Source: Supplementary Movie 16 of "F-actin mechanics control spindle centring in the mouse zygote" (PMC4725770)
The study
The authors film one-cell mouse embryos (zygotes), obtained by in vitro fertilization, by live spinning-disk microscopy at 37 °C. They test what actin filaments, microtubules, Myosin-II and the mechanics of the cell contribute to where the chromosomes and spindle lie during the first mitosis.

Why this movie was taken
It is a drug-treatment experiment. The embryo was treated in metaphase with 1 µg/mL Cytochalasin D, which depolymerizes actin filaments. It expresses His-RFP (histone-RFP), which labels the chromosomes, shown in purple/magenta as a Z-projection over 20 µm; the grey image is transmitted light. Actin itself is not shown. Single panel, 4 frames, one picture every 30 min; no clock is printed. Scale bar 10 µm. The caption says both "in metaphase" (treatment) and "from NEBD" (nuclear envelope breakdown), so the exact stage of the first frame is unsure.

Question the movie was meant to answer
When actin filaments are depolymerized in metaphase, where in the cell are the chromosomes, and how, if at all, do they move over time?

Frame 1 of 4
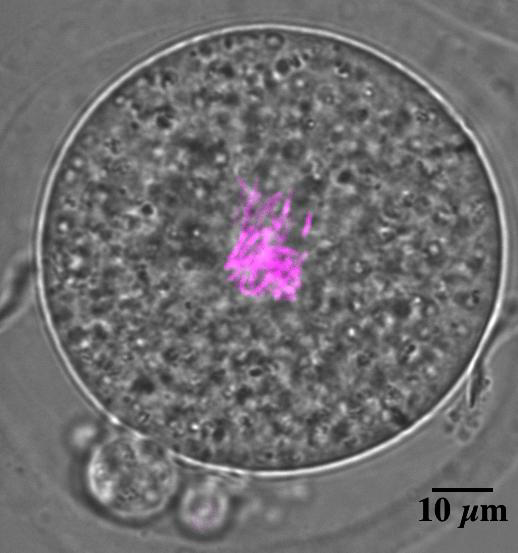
The mouse zygote is about to make its first division, which normally yields two equal blastomeres, so its chromosomes and spindle need to lie near the cell centre. Earlier, two pronuclei, one from each parent, move inward, and work in mouse zygotes implicates both actin and microtubules in this. After nuclear envelope breakdown, microtubules build a spindle without centrioles, so it lacks the large centrosomal asters that centre spindles in many other embryos. Cytoplasmic actin and the contractile actomyosin cortex could then push, anchor or cage the spindle. Cytochalasin D, which caps filament ends and breaks down the network, tests whether the chromosomes still need actin to hold or correct their position.

Here the histone-RFP-labelled chromosomes already lie close to the centre of a round cell roughly 75 µm across. They are condensed into separate rods, so the embryo is in mitosis, but they form a loose cluster with strands splaying from one side and one rod apart, rather than a tight plate. That resembles prometaphase, although a tilted plate projected over 20 µm could look similar. The polar bodies, one with faint histone signal, mark the products of meiosis. Neither spindle nor actin is labelled, so drug efficacy cannot be judged, and one frame cannot show movement.

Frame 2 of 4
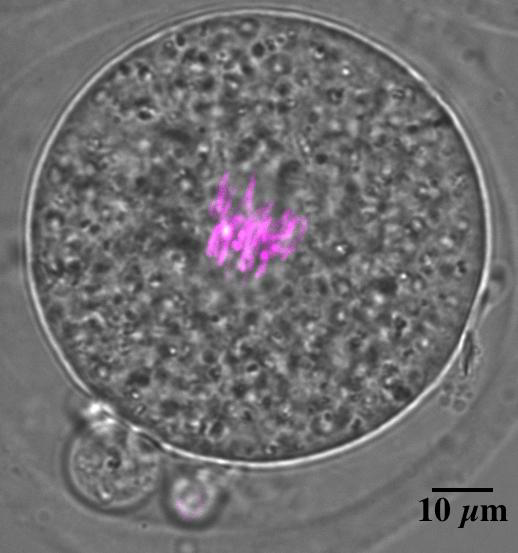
The chromosomes stay near the middle of the zygote while becoming better ordered. After correcting for a small drift of the whole embryo, the histone-RFP cluster has shifted only about 2 µm relative to the cell outline, too little to call directed movement in a cell roughly 75 µm across. Within the cluster, the rods now lie roughly parallel in a broader, shallower band, although a few arms still project from one side. This probably reflects microtubules and kinetochore motors bringing the chromosomes toward a metaphase plate, but rotation of the spindle could look similar in projection. There are no separated sister sets, so anaphase is not visible.

If Cytochalasin D has removed the filaments, holding a central position over these 30 min does not require an intact actin network. Spindle microtubules could supply the hold, or the chromosomes may simply lack any force displacing them; with no net actomyosin push or pull, viscous cytoplasm would leave them where they were.

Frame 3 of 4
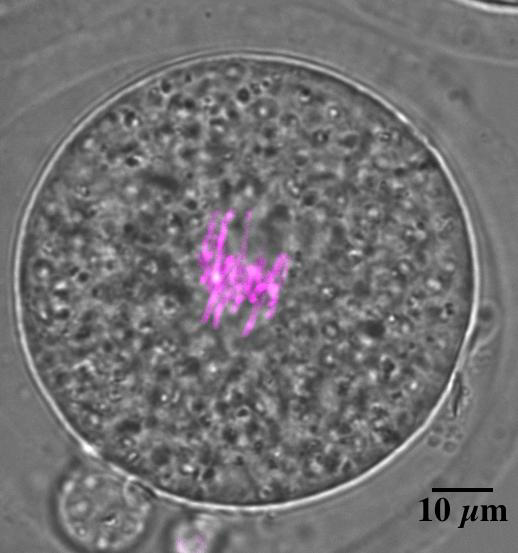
The chromosomes hold their central position for a second interval, so the zygote shows no sign of losing or correcting their placement under Cytochalasin D. The whole embryo drifts by about 8 µm, but relative to the cell outline the histone-RFP cluster moves by well under 1 µm. That supports a stable position that does not need ongoing actin force, though it cannot tell microtubule anchoring from simple lack of a displacing force.

The cluster has lengthened along the rods, from about 13 to 18 µm, while its width across them has hardly changed. Most of the histone signal still sits in one central band, the rods are more nearly parallel than before, and long arms project from both sides. This looks like a metaphase plate seen roughly edge-on: mouse chromosomes are telocentric, so centromeres held near the spindle equator can leave long arms trailing toward either pole. Sister kinetochores are therefore probably attached to opposite poles by now, although no kinetochore or microtubule is labelled and a changed spindle tilt could also lengthen the view. The signal has a single peak along the rods, with no gap between two sister sets, so anaphase is not evident.

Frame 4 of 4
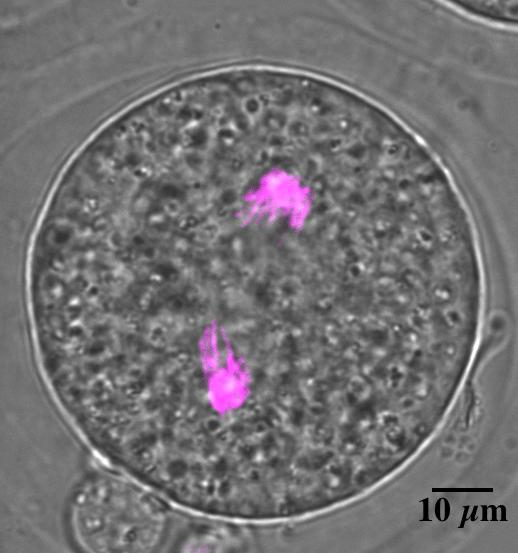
The zygote has gone through anaphase: two histone-RFP sets now lie about 31 µm apart, each compact at its outward end with arms trailing toward the midzone. Kinetochore microtubules probably pull the telocentric chromosomes centromere-first while spindle elongation drives the sets apart, though the 30-minute gap hides the sequence. The sets separated along almost the same axis as the rods of the previous frame, which supports the reading of that frame as a bioriented metaphase plate with long arms.

The two sets lie about 17 and 15 µm from the cell centre, and their midpoint is within about 1 µm of it. Thus the division remains centred from the first frame through segregation, with no sign that intact actin filaments are needed to hold it.

The cortex is still round, without a furrow or any stretching of the cell along the division axis. That fits Cytochalasin D blocking the actomyosin ring, but the movie ends too early to show failed cytokinesis. Because the chromosomes started central, the movie tests maintenance, not whether an off-centre spindle could recentre.

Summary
The mouse zygote keeps its chromosomes near the cell centre through mitosis and separates them despite Cytochalasin D. Normally, microtubules build the spindle and move chromosomes, while cytoplasmic actin and cortical actomyosin can push, hold or anchor the spindle. Here the chromosomes are already central, and past nuclear envelope breakdown, in the first frame.

At 0 min the histone-RFP-labelled chromosomes form a loose central cluster. By 30 min the rods lie nearly parallel in a band, and by 60 min long arms project from both sides. This was probably a bioriented metaphase plate, because by 90 min two sets lie about 31 µm apart along almost the same axis as the rods, with arms trailing toward the midzone. Kinetochore microtubules and spindle elongation probably did this, but the spindle is unlabelled and anaphase fell between frames. No furrow has formed at 90 min, which fits loss of the actomyosin ring but could also be too early: an untreated embryo from the same study is deeply furrowed in its first anaphase frame, but its sets are already about 44 µm apart.

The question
The chromosomes stay near the centre and show no directed movement relative to the cell until anaphase. In frames 1 to 3 the cluster remains within about 2 µm of the middle of a 75 µm cell, despite drift of the whole embryo. In frame 4 two sets have moved apart about equally, with their midpoint still central.

The movie answers the descriptive question clearly within the image plane, for one embryo. It answers the mechanism only partly: depth is hidden, actin loss is not verified, and 30-minute intervals could miss brief movements. Companion movies, one embryo each, help. With nocodazole in metaphase, or with both drugs, the chromosomes also stay roughly where they were, about 4 µm and 1 µm from the centre, without segregating. That favours a lack of displacing force over microtubule anchoring. With Cytochalasin D added around nuclear envelope breakdown, the chromosomes instead remain about 10 µm off centre, so actin may matter for centring earlier. Maintenance in metaphase appears not to need intact actin; this embryo did not test recentring.

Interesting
First, the sets separate along an axis that points, in projection, within about 15° of the polar bodies. How the first cleavage plane relates to the polar body is disputed in mice: some models have it pass near the second polar body, while oocytes held still from sperm injection to cleavage divided mostly across their shorter diameter, often near the equator (PMC11741683). This axis fits the second pattern, so it need not be a drug effect, and polar bodies may shift; confidence is low. Three-dimensional imaging of treated and control embryos would test it.

Second, the band looks stepped, with the rods at one side offset by roughly 3 to 4 µm from the rest, most clearly at 60 min. In mouse zygotes two separate spindles form around the parental genomes and keep them apart through this division (PMC8563290), so the step could reflect parental groups or simply tilt. Confidence is low; parent-specific centromere labels with a tubulin marker would tell.

Third, one separated set is a broad cap and the other a compact mass with long trailing arms. The difference is clear, but its cause is not: a tilted spindle, unequal pole focusing or late-segregating arms. Full z-stacks every minute with pole and kinetochore markers would distinguish these.

